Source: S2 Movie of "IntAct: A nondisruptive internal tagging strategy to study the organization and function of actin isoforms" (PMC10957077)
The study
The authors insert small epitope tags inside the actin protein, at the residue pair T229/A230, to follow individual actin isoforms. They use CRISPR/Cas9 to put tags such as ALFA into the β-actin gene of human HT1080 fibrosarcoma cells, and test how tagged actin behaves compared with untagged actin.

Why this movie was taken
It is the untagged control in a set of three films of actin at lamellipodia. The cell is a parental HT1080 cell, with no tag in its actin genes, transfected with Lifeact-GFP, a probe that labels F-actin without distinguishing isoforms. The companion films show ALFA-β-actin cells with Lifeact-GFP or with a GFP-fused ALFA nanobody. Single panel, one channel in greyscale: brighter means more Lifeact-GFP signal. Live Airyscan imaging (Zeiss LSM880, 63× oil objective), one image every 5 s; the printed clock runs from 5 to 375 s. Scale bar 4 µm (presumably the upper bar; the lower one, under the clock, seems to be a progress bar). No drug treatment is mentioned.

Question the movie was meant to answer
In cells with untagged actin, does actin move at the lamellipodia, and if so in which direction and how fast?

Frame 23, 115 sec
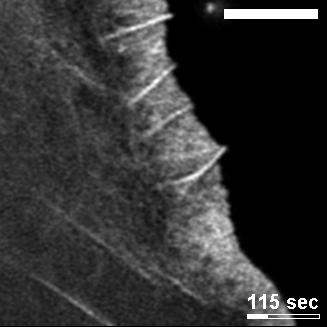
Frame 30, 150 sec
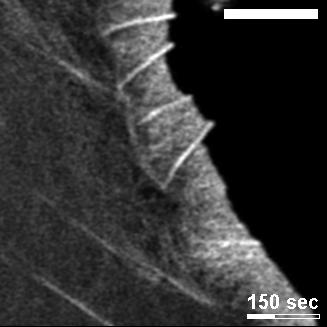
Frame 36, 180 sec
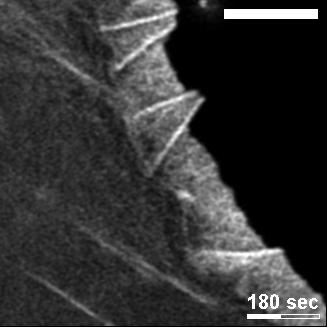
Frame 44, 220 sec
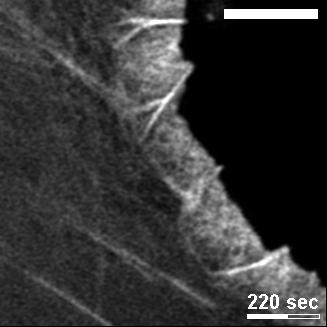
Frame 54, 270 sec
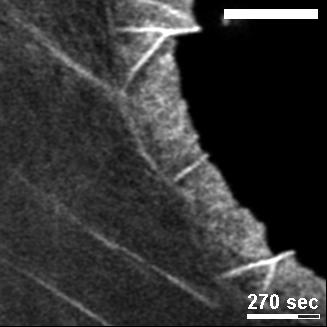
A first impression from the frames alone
Successive microspikes and rear arcs dock at the front end of one lamella bundle as it brightens. Seen: the base of the spike born at about 65 s meets this bundle end at about 120-150 s. The large merged spike's base sits there at about 225-275 s, and the new spike of 350-375 s ends there too. The rear arc also joins this point, and the bundle becomes brighter and ends in a splayed triangle late on. The notes report that the bundle creeps rearward at 0.5-0.8 µm/min, yet its front end stays close to the boundary, so the bundle is probably being extended at that end. Known: stress fibres can elongate from adhesion-linked ends. Inference: the node may be an assembly site fed by microspike bases and arc filaments. Several bundles meeting one node is more specific than general feeding from the lamellipodium, although actual transfer is not resolved.

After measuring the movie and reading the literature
Drifting microspikes brush past a growing actin bundle
In one crawling human tumour cell, an actin bundle behind the cell edge grows brighter while thin actin spikes touch its front end one after another; one spike slides past without slowing, and whether the spikes feed the bundle cannot be decided from the film.

Whether microspikes feed this bundle is not decided here: no spike actin was marked and no adhesion or myosin was imaged. The film shows contacts and growth, in one bundle of one cell.

The upper oblique bundle rises about fourfold in contrast from frame 21 to the end while the lamella reference stays flat. Brightening mostly starts near the lamellipodium boundary and spreads back, roughly in step with speckles moving rearwards at 0.5-0.8 µm/min. The rearmost segment is out of order and one of four speed windows disagrees. This favours extension at the front, as the reader suggested; strands zipping together probably add to it.

Two of the three spikes named by the reader touch the bundle end; the third only arrives. The first touches at 115-150 s and passes at unchanged speed, about 1.5 µm/min. A short extra spike touches briefly and is absorbed by the large one. The large spike touches at about 250-285 s, later than reported, bends its tail to the node and lets go. "Docking" is therefore too strong for the contacts that can be followed: they last about 20-40 s, and spikes drifting along the boundary must cross the bundle end anyway.

The reader's refutation test was whether the bundle brightens equally with nothing docked. None of three segments shows a significant difference, nor any at lags of 4 and 8 frames. This is weak evidence: a synthetic control detects fully contact-driven growth but probably misses 60% coupling. One result goes the other way: next to the node the bundle gained during both main contacts and lost slightly in the two long spike-free intervals, though spike light contaminates that segment and it was already rising before the first contact. Growth further back in the last spike-free interval does not settle it, as it could be delayed delivery. A lower bundle brightens about fivefold at about the time of the first contact, with no spike seen at its end in 16 sampled frames, so contact is probably not required.

In the companion films, S3 shows arcs linking spike bases and a bundle separating from the boundary, not successive contacts; S4 is too crowded.

The paper uses this movie for flow speed only. Filopodial roots merging into arcs and bundles, and lateral filopodia becoming arcs or vanishing, are published; two 2008 papers with directly relevant titles were not opened. What remains is a single instance of a known process, of low interest without photomarking.

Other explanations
1. Microspike bases donate filaments to the bundle, about 30%. For: repeated contacts, C's bent tail, gain next to the node during contacts A and C but not in long spike-free intervals, a bright fragment near the node at frame 35. Against: no base seen turning into the bundle, A does not pause, 0 of 9 docking tests significant, lower bundle A brightens without visible contact. Weak test: four contacts, 60% coupling would probably be missed.
2. Lateral merging of existing lamella strands alone, about 8%, but probably contributes. For: strands converge in frames 20-45; lower bundle A zips up. Against: a wide strip across the bundle rises in all five segments, from 1.0-1.1 to 1.3-1.7 times the reference, so actin is added and not only concentrated, unless a lamella gradient moves through.
3. Focus or display change, about 2%. Lamella reference flat, lamellipodium mean 137 to 131; the three bundles rise by different factors.

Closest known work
Nearest opened: PMC2910478, 2010: lateral filopodia drift along the lamellipodium, merge, take up myosin II at their base and become actin arcs, or vanish before the lamella. Same: drift, merger, both fates. Differs: filopodia become arcs; no successive contacts at one bundle end.
PMC3396643 (opened), 2012: after blebbistatin washout, filopodial roots bend and merge into concave arcs and transverse bundles, called the earliest stress-fibre precursors. Same geometry; no single node followed.
PMC7296148 (opened), 2020: lateral drift and fusion of bundles explained by lamellipodial flow.
PMC7239657 (opened): lateral flow of microspikes driven by assembly at the edge.
Nemethova et al. 2008 and Anderson et al. 2008, direct precedents by title, not opened, known from reference lists. PMC4714978, abstract only: arcs fuse into ventral stress fibres.
Left as new: only several spikes in succession touching one bundle end, seen once.

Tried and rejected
Rear-boundary segmentation was unreliable, so node positions from a check were not used, only its spike streaks. Base tracking lost C after frame 42 and, at the lower threshold, A after frame 21. The first tracking run failed with a software error. Axial cross-correlation probably aliased in one window. The docking test counts D (frames 71-75) as contact although it only arrives, which lowers the docked rates. The first draft gave an eightfold rise from frame 1; replaced by fourfold from frame 21. Docking of C at 225-275 s was rejected.

